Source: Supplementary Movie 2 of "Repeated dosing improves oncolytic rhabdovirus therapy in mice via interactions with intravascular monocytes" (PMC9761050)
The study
The authors inject vesicular stomatitis virus (VSV∆M51, an attenuated strain) intravenously into mice with tumors under the skin, once or twice 48 h apart, and use intravital microscopy, among other methods, to follow the virus and immune cells.

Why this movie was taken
It shows fluorescently labelled virus given as the second dose, in the tumor of a living, anaesthetised mouse (CT26 LacZ colon carcinoma in the matching figure; BALB/c hosts). Blue is virus (VSV-AF647). Green is Ly6G, a neutrophil marker. Red is an injected antibody that changes between three parts: CD11b (myeloid cells, including neutrophils and monocytes) in part 1, Ly6C (high on inflammatory monocytes) in part 2, CD169 (found on some macrophages and monocytes) in part 3. No vessel or tumor cell colour is listed. The file opens with a text card. The last usable frame has a 50 µm scale bar; frame interval and total time are not given.

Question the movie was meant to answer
Where is second-dose virus found in the tumor, and which of the labelled cells, if any, is it associated with?

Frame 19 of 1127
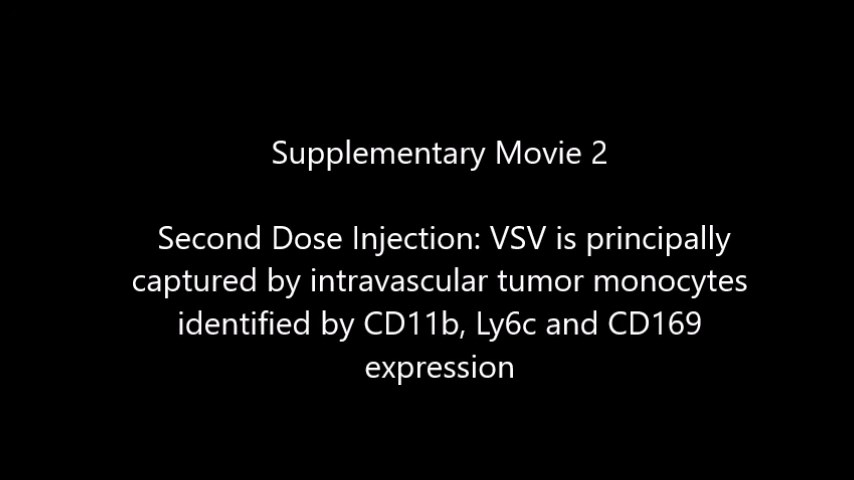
Virus injected into a tail vein reaches a subcutaneous colon carcinoma only through the tumor's blood vessels, so leukocytes in those vessels can meet it before any cancer cell does. VSV is a small, bullet-shaped enveloped rhabdovirus, about 180 nm long. Single virions fall below the resolution of this microscopy, so bright VSV-AF647 spots will more likely be clusters or particles concentrated on or in a cell, and the dye reports labelled particles, not infection or replication. Neutrophils carry Ly6G and CD11b. Inflammatory monocytes carry CD11b and high Ly6C but little or no Ly6G, and from other work type I interferon induces CD169, a sialic-acid-binding lectin that can hold enveloped virus. A first dose 48 h earlier could therefore have recruited and primed such cells, and early antibody or complement could also promote capture; these are possibilities the movie may not separate.

The experiment asks which cells hold second-dose virus: signal with CD11b but without Ly6G would favour monocytes, and Ly6C and CD169 would refine that.

No tissue is visible yet, so the tumor's state is unknown. The opening card gives the authors' conclusion, capture principally by intravascular monocytes, which the coming frames must support; without a listed vessel label, "intravascular" will be harder to judge.

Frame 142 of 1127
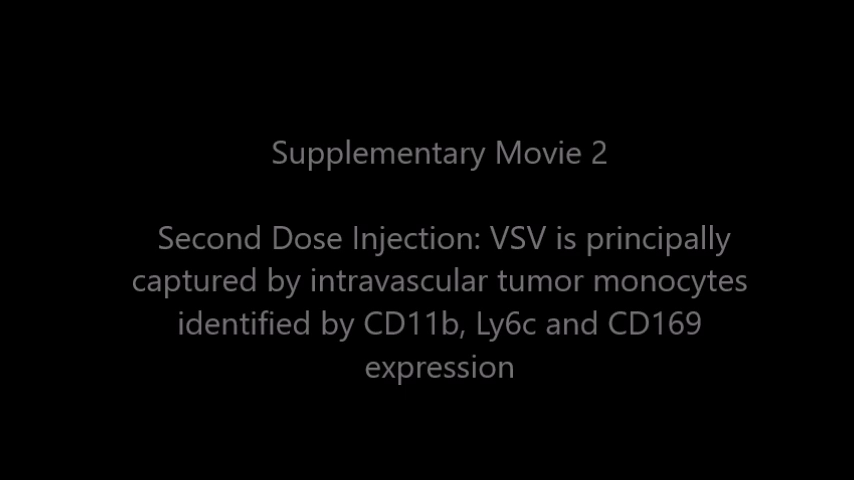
The tumor, its leukocytes and the virus have still not been shown: only the opening card is present, now fading out, so this interval says nothing about where second-dose VSV goes or which cells hold it. The capture by intravascular monocytes named on the card remains the authors' claim, untested here.

When tissue appears, the most telling biology will be whether virus-bearing cells stay put or move. Virus inside or firmly bound to a leukocyte should travel with that cell from frame to frame, whereas virus merely passing in blood should overlap it only briefly. Monocytes crawling along or arrested on the vessel wall would be well placed to take virus from flowing blood. CD11b alone cannot identify them, because neutrophils carry it too, so the absence of Ly6G on the same cell will matter most in part 1.

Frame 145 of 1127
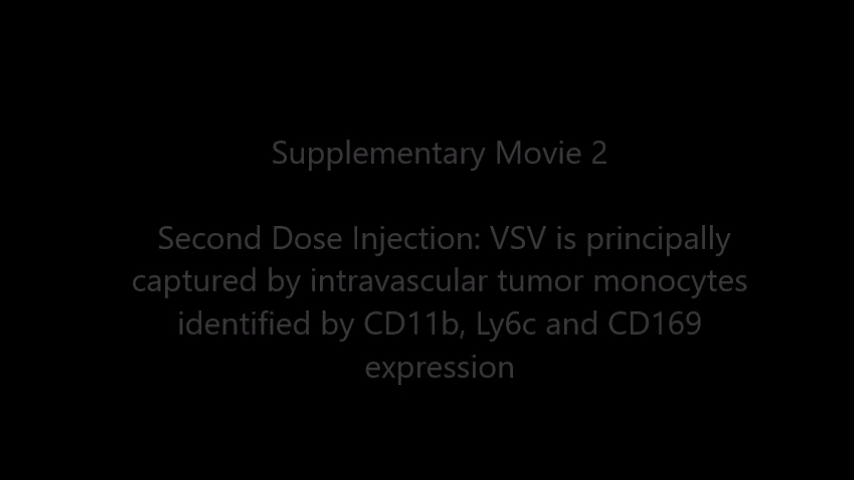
The tumor and its cells remain out of view: only the opening card is present, dimming further, so these three frames add no evidence about where second-dose VSV goes or which leukocytes hold it.

One point about the coming labels is worth settling first. The three myeloid antibodies are shown in separate parts, so unless the same cells are followed throughout, CD11b, Ly6C and CD169 on virus-bearing cells would be inferred as one phenotype rather than shown together on a single cell. Ly6C is also not exclusive to monocytes: from other work, mouse neutrophils carry it at intermediate levels, some lymphocytes express it, and it marks mouse blood vessels [PMC8744623]. Ly6G would be the reference for excluding neutrophils wherever it is shown alongside an antibody, while CD169 could mark either an interferon-exposed monocyte or a macrophage.

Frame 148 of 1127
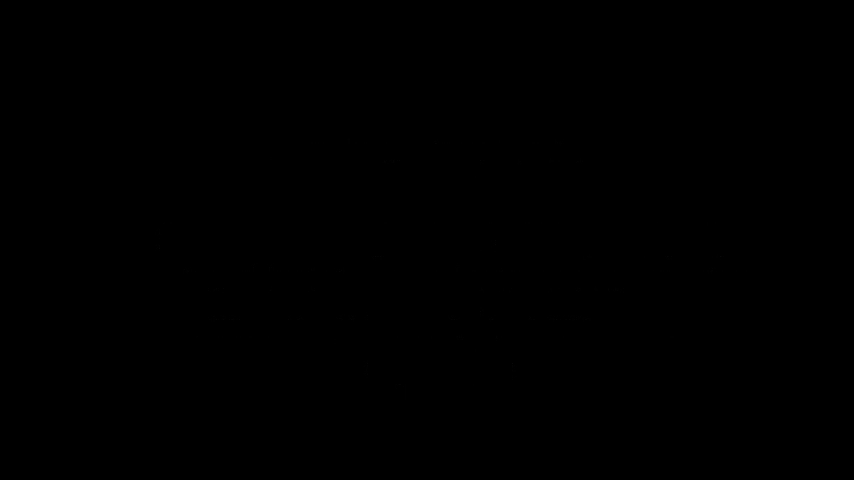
The tumor is still not in view: the opening card has now faded to black, and the faint specks left when this frame is brightened trace the vanished lettering, so they should not be read as VSV-AF647 particles or labelled leukocytes. The darkness is an edit between card and recording; it does not mean that virus or myeloid cells are absent from the tumor.

The biology therefore stands where it did, with capture by intravascular monocytes stated by the authors but not yet shown. One caution applies once tissue appears: an injected antibody reaches cells inside vessels first and most easily, and tumor vessels are often leaky and unevenly perfused. Leukocytes deep in the tissue could thus be under-labelled, so virus lying away from any marked cell would not prove that it is free or in a cancer cell.

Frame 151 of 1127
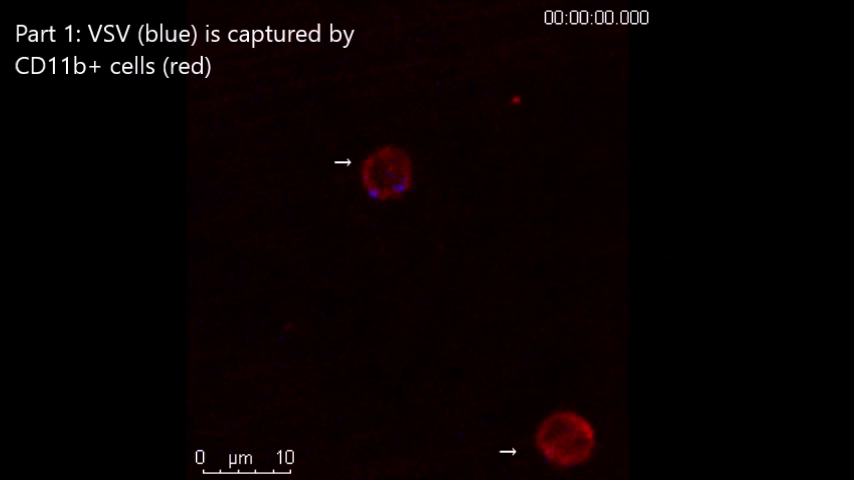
Two CD11b-bearing leukocytes are now in view, and one already carries second-dose virus when the clock reads zero, so the capture itself happened before recording. CD11b, a surface integrin subunit, outlines each cell as a ring. VSV-AF647 forms about two compact spots along one side of the upper cell, roughly a micrometre across, which suggests clusters of virions bound at the membrane or just taken up beneath it. The lower cell has at most a trace of virus, so cells with CD11b do not all carry the same load.

These cells could be monocytes or neutrophils, because both carry CD11b. The caption here lists only virus and CD11b, and no Ly6G signal appears anywhere in the tissue, so Ly6G may simply not be displayed and its absence cannot exclude neutrophils. Both are round, with no leading edge or tail, so they are probably not crawling; a single image cannot tell arrest from drifting. Their outlines are 6–7 µm wide, small for monocytes, perhaps because the optical section misses the widest plane. No vessel wall is evident, so "intravascular" remains unshown.

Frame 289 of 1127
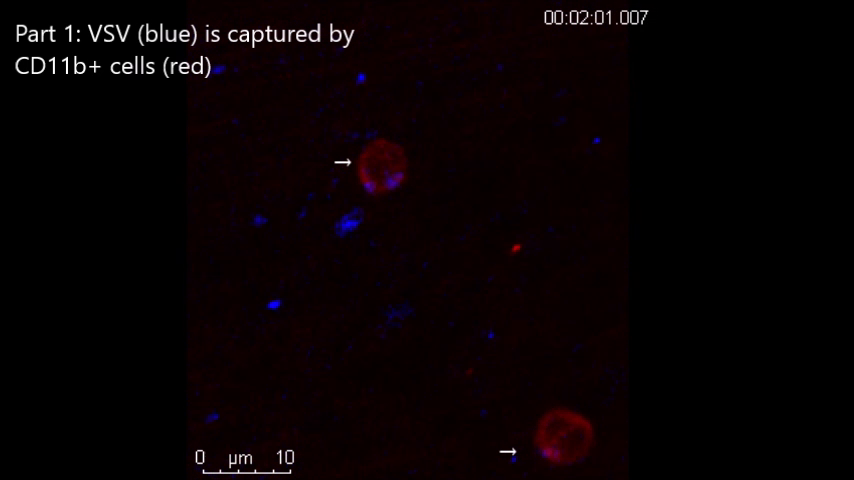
Both CD11b-bearing leukocytes are arrested, and the lower one gains virus. Over two minutes they shift by a micrometre or less and stay round, so they are held in place, neither drifting with blood nor crawling. The upper cell keeps its two VSV-AF647 clusters on the same side, as expected for firmly bound or internalized virus. The lower cell, with only a trace at first, shows a spot at its edge within about half a minute, which brightens several-fold by 1:10–2:00 while its CD11b signal falls by roughly a quarter. Better focus alone is therefore an unlikely explanation.

This capture begins while little virus is in view, so visible clumps are not needed for it; smaller, dimmer particles probably supply it. From about 1:15 virus around the cells rises sharply, including a clump about 7 µm long, possibly an aggregate stretched by motion during scanning. The clumps change position between views while the cells stay put, so the cells probably sit in flowing blood, perhaps meeting a fresh bolus. That supports an intravascular location, though no wall is visible.

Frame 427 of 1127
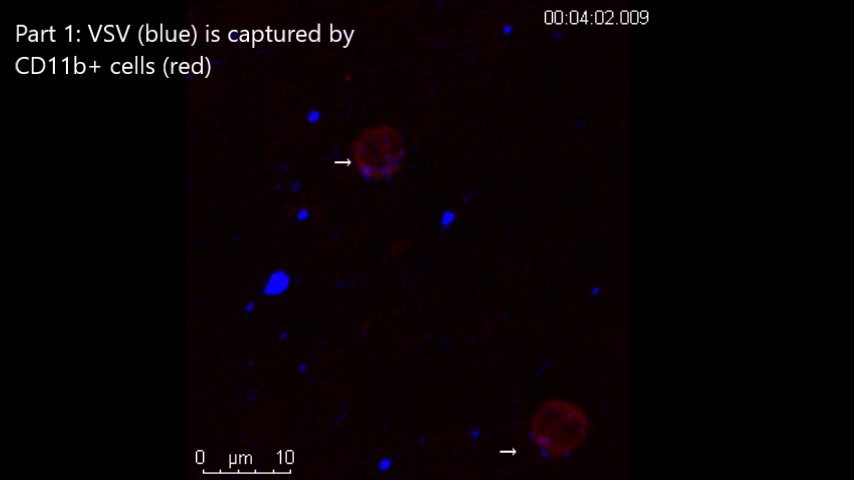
The two arrested CD11b-bearing leukocytes keep their VSV and collect more in small pieces, while most virus passes them by. On the upper cell, clusters persist on the side already loaded and fainter puncta now reach further around the rim. The lower cell keeps its first edge spot and gains more: by about 2:48 a second deposit sits on the rim beside the first, and fine puncta appear near the opposite rim, and both last to 4:02. Repeated small encounters with blood-borne virus would explain this, though spreading of bound clusters or a changed focal plane could contribute. CD11b dims steadily in both cells, which fits bleaching or receptor internalization, although slow focus change is possible.

Around them, virus clumps up to about 10 µm long come and go between views, often stretched along a shared diagonal. That fits flow along one axis and shows that labelled virus keeps arriving rather than in a single bolus. The clumps may be aggregates or virus on unlabelled platelets or cells.

Both leukocytes shift 1–2 µm in the same direction, mostly tissue drift rather than crawling.

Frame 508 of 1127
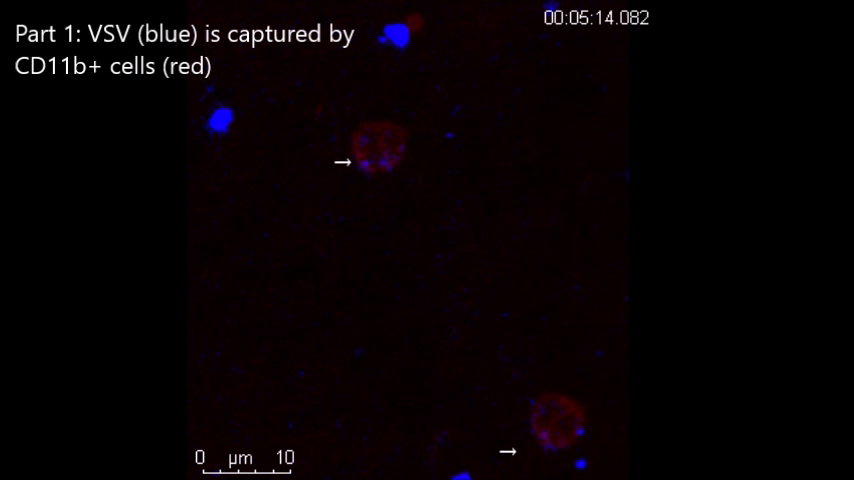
Capture by these two arrested CD11b-bearing leukocytes is selective: most contacts with circulating VSV do not last, while small pieces stay. A clump about 2 µm across touches the lower cell at about 4:25 and has gone by the next view, as has a larger one over it at about 4:54, and a bright spot on the upper cell's rim at about 5:02 is gone at the end. Flow probably pulls large aggregates away before enough receptors engage, though such overlaps could also be aggregates passing above or below the cell.

The upper cell keeps its original pair of clusters, with finer puncta around the rim. The lower cell gains another spot at about 4:13, on the side away from its older deposits, still there at 5:14, which fits firm binding at a fresh site. Some puncta now lie inside the CD11b outline, so uptake is possible, but one optical section cannot separate it from virus on the membrane above or below.

Both cells stay in place to the end. CD11b alone leaves their identity open between monocytes and neutrophils.

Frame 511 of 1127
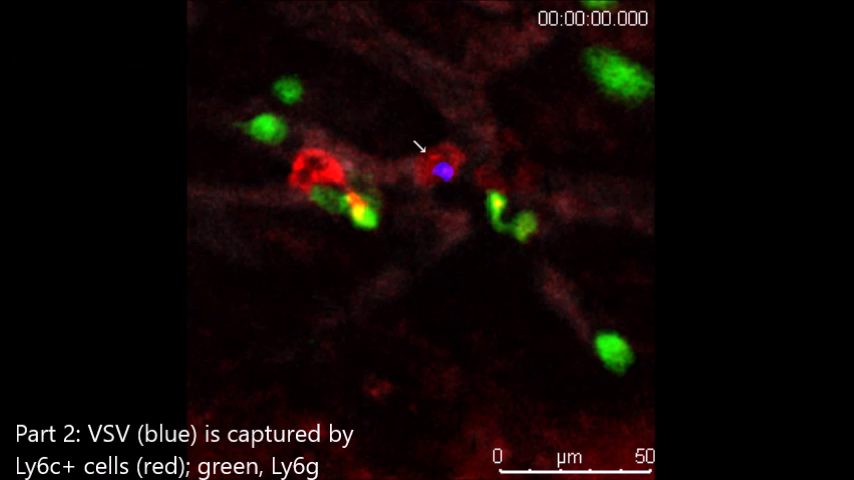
A different tumor field now opens with its clock at zero, and a Ly6C-bearing, Ly6G-negative cell already holds VSV, so this capture too preceded recording. That phenotype fits an inflammatory monocyte better than a neutrophil. Its virus forms one compact mass about 7 µm across on one side of a roughly 16 µm cell, far more than the puncta in part 1, probably a bound aggregate or virus gathered in an internal compartment.

Neither the brighter Ly6C cell nearby nor the several Ly6G-positive neutrophils show virus, so capture is selective even among Ly6C cells. Where Ly6C and Ly6G coincide, a neutrophil may carry intermediate Ly6C or touch a monocyte.

Faint branching bands, probably capillaries, run through the loaded cell's position, supporting but not proving an intravascular location. Endothelial Ly6C could mark them, since the protein labels mouse vessels [PMC8744623], but they also carry a faint signal beyond Ly6C, as a plasma label would give; none is listed.

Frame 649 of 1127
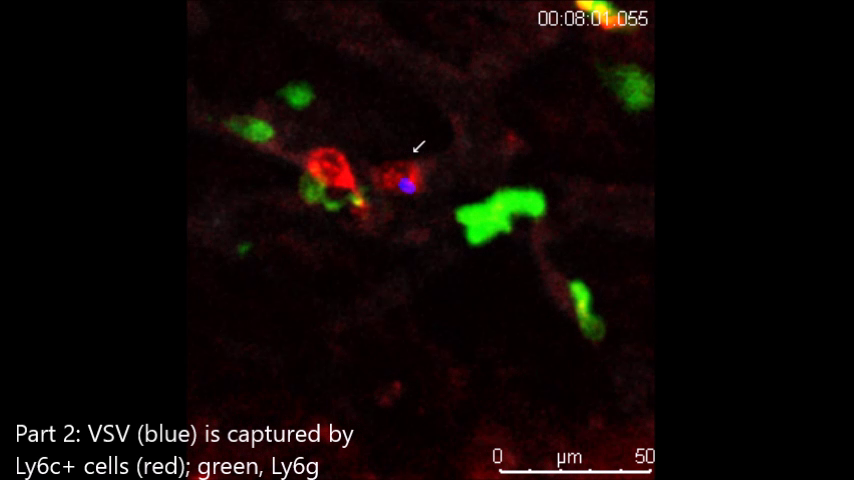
The Ly6C-bearing, Ly6G-negative cell crawls and carries its VSV with it. Over eight minutes it advances about 15 µm relative to the tissue, roughly 2 µm/min, toward the brighter Ly6C cell. The viral mass stays compact and travels with the cell, ending toward its rear, so the virus is firmly attached or internalized and is not just passing by. This probably reflects integrin-based crawling by a monocyte, and its path along a faint branching band strengthens the intravascular reading.

Neutrophils use the same network. One squeezes down a narrow branch with a thin tail trailing, covering most of its distance in the first four minutes. Brightly Ly6G-positive material reaches the junction by about 2:05, narrows to two lobes joined by a thin neck at about 4:20, and later forms a mass about 30–35 µm long, probably two or more neutrophils in contact. They come within roughly 12 µm of the loaded cell, yet none visibly acquires VSV. With no free virus evident here, however, their chance to capture it now is limited.

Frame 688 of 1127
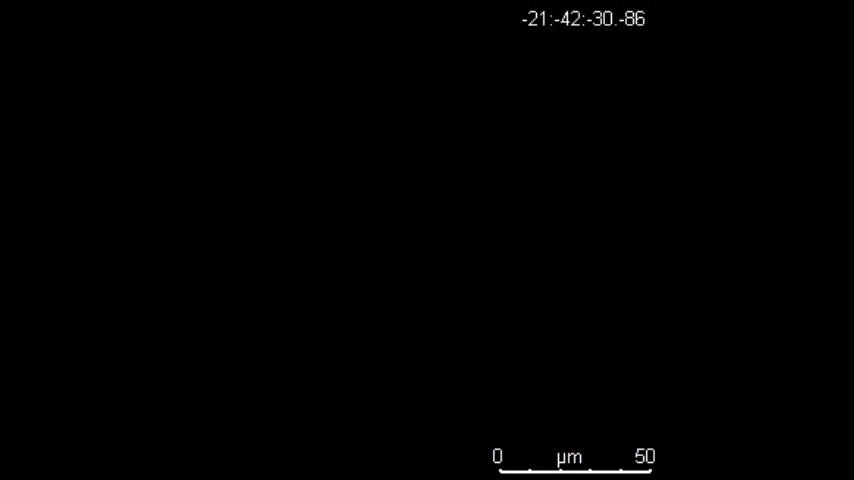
Neutrophils leave the junction one behind another, while the Ly6C-bearing, Ly6G-negative cell keeps its VSV. The bilobed Ly6G mass shows a clear gap by about 8:22, confirming at least two neutrophils. They are joined again by 8:43, perhaps by a protrusion or trailing tail. One then lengthens into the narrow branch and follows the neutrophil ahead. In under two minutes the leader advances about 19 µm and the follower about 15 µm, roughly 8–11 µm/min, a typical neutrophil crawling speed. Their narrowing fits confinement in a capillary, although a tissue channel could look similar.

The loaded cell creeps only 2–3 µm toward the brighter Ly6C cell. Its viral mass moves with it, still compact, so ten minutes of carriage favours firm binding or uptake over passing contact. Neither the neutrophils nor the brighter Ly6C cell visibly takes virus from it.

The final darkness, with its invalid clock, marks the end of the recording and not loss of cells or virus.

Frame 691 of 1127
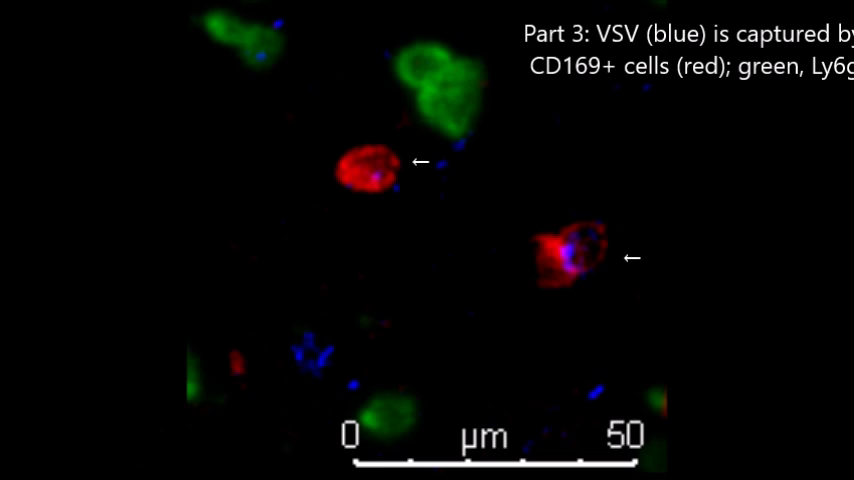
In this new tumor field, two CD169-bearing, Ly6G-negative cells already hold VSV, so capture again preceded recording. Their loads differ. The oval cell, about 11 by 8 µm, has one small spot within its outline and another at its edge. The other has a viral crescent roughly 5 µm long where a strongly CD169-positive part meets a dim-centred ring studded with finer puncta. That could be one monocyte with a rounded extension or large compartment, or two cells pressed together with virus between them.

CD169 fits interferon-exposed monocytes but also macrophages, and its presence does not show that it is the receptor holding virus.

Selectivity looks less absolute here: a spot overlaps one neutrophil and another touches a neutrophil cluster, though both could be passing contacts. A loose ring of virus, about 7 µm across, lies away from either marker, perhaps on an unlabelled cell or as an aggregate. Persistence over time must separate binding from overlap.

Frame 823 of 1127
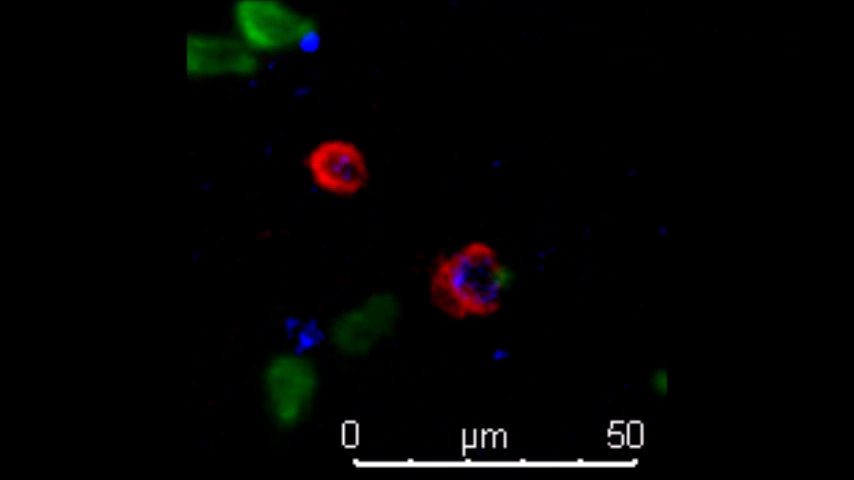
The CD169-bearing, Ly6G-negative cells hold on to their VSV, but neutrophils now appear to carry virus too. The more heavily loaded CD169 cell crawls about 20 µm, its CD169-rich side leading and the virus-studded ring behind, before rounding up. Both parts travel together, favouring one monocyte with a large compartment, or with its nucleus forming the dim centre, although a tightly attached second cell remains possible. Virus stays around that centre throughout, as firm binding or uptake would produce. The other CD169 cell shifts only about 5 µm; small spots recur within its CD169 outline even after neutrophils brush past.

Near it, a compact viral clump stays at the tip of a neutrophil as both move roughly 25–30 µm. The clump trails, so it is probably stuck to the uropod, the rear, where other cargo such as pathogenic Neisseria can ride on neutrophils [PMC3174955]. A second neutrophil, crawling past the CD169 cell, shows finer puncta within its outline in several views but not all, so its hold is less certain. Capture therefore favours monocytes without excluding neutrophils.

The unmarked viral ring barely moves, probably anchored to an unlabelled cell or matrix.

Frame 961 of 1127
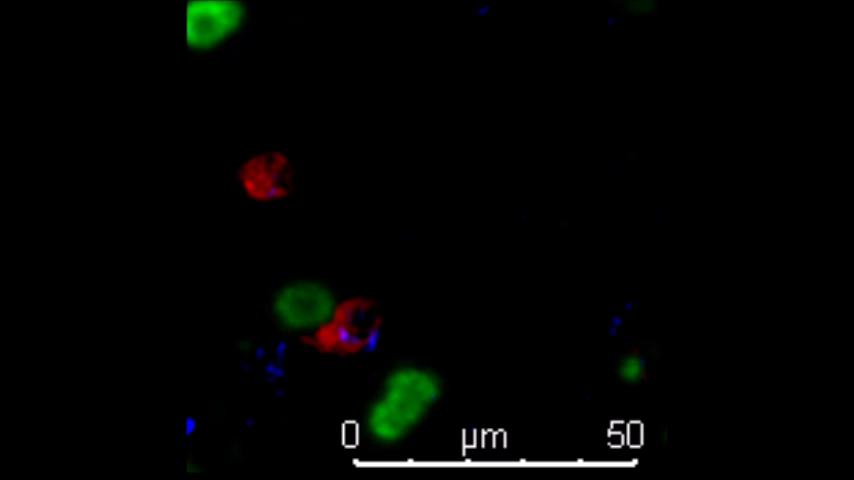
The more heavily loaded CD169-bearing cell keeps crawling with its VSV, advancing roughly 15 µm beyond the field's shared drift. Its CD169-rich side still leads, tapering to a point by the end, while the dim-centred part follows. The virus around that centre resolves into fewer, brighter deposits, one overlapping CD169, possibly because membrane-bound clusters are being gathered or internalized, though a changed optical section could do the same.

On the way it meets a neutrophil and stays pressed against it, yet no virus lastingly transfers. The other CD169 cell also keeps its puncta through a brief squeeze by two neutrophils. Its thinner, dimmer outline at the end is probably focus or bleaching.

The neutrophil carrying the clump leaves the field with it still attached, strengthening the case for binding. A spray of fine particles appears and vanishes as nearby cells dim, so it may be passing virus or another focal plane. The unmarked viral ring loosens into separate specks.

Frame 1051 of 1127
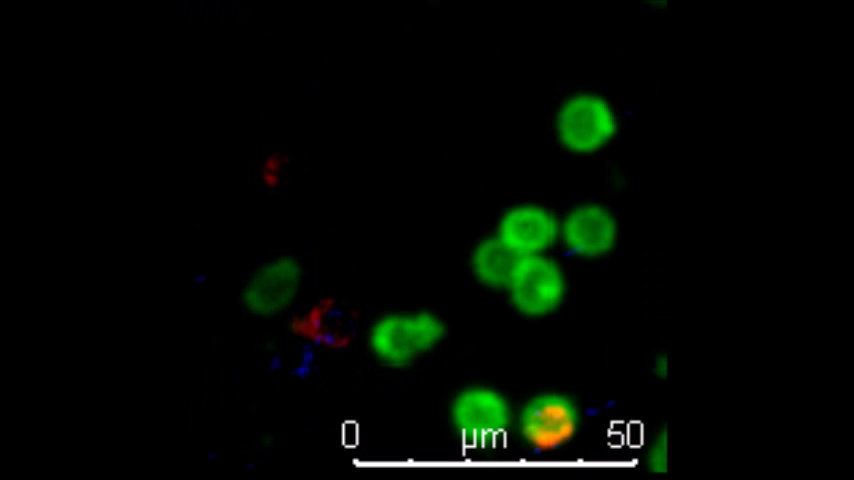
The more heavily loaded CD169-bearing cell has nearly stopped crawling and keeps its VSV, while neutrophils stream past. Puncta persist around its dim centre in view after view, as firm binding or uptake would produce. The other CD169 cell fares differently: its puncta fade and are no longer seen from about a third of the way through, as its outline shrinks from roughly 90 to under 20 µm². Losing both together suggests that much of this cell has left the optical section, so release of virus cannot be inferred. Paler CD169 on the loaded cell is likewise more likely focus or bleaching than loss of the protein.

Two neutrophils test for transfer. The one pressed against the loaded cell, which has stayed beside it for many views, separates by the end; another crawls up, comes close and draws back with a short protrusion. Neither visibly keeps virus.

Many other neutrophils are round and present for only one view, so they are probably carried by blood or rolling, which strengthens the intravascular reading. Elongated viral clumps also come and go. Virus spots on rounded neutrophils are too brief to prove capture.

One late arrival carries patchy CD169 with Ly6G: perhaps a neutrophil bearing monocyte or macrophage fragments, or two overlapping cells.

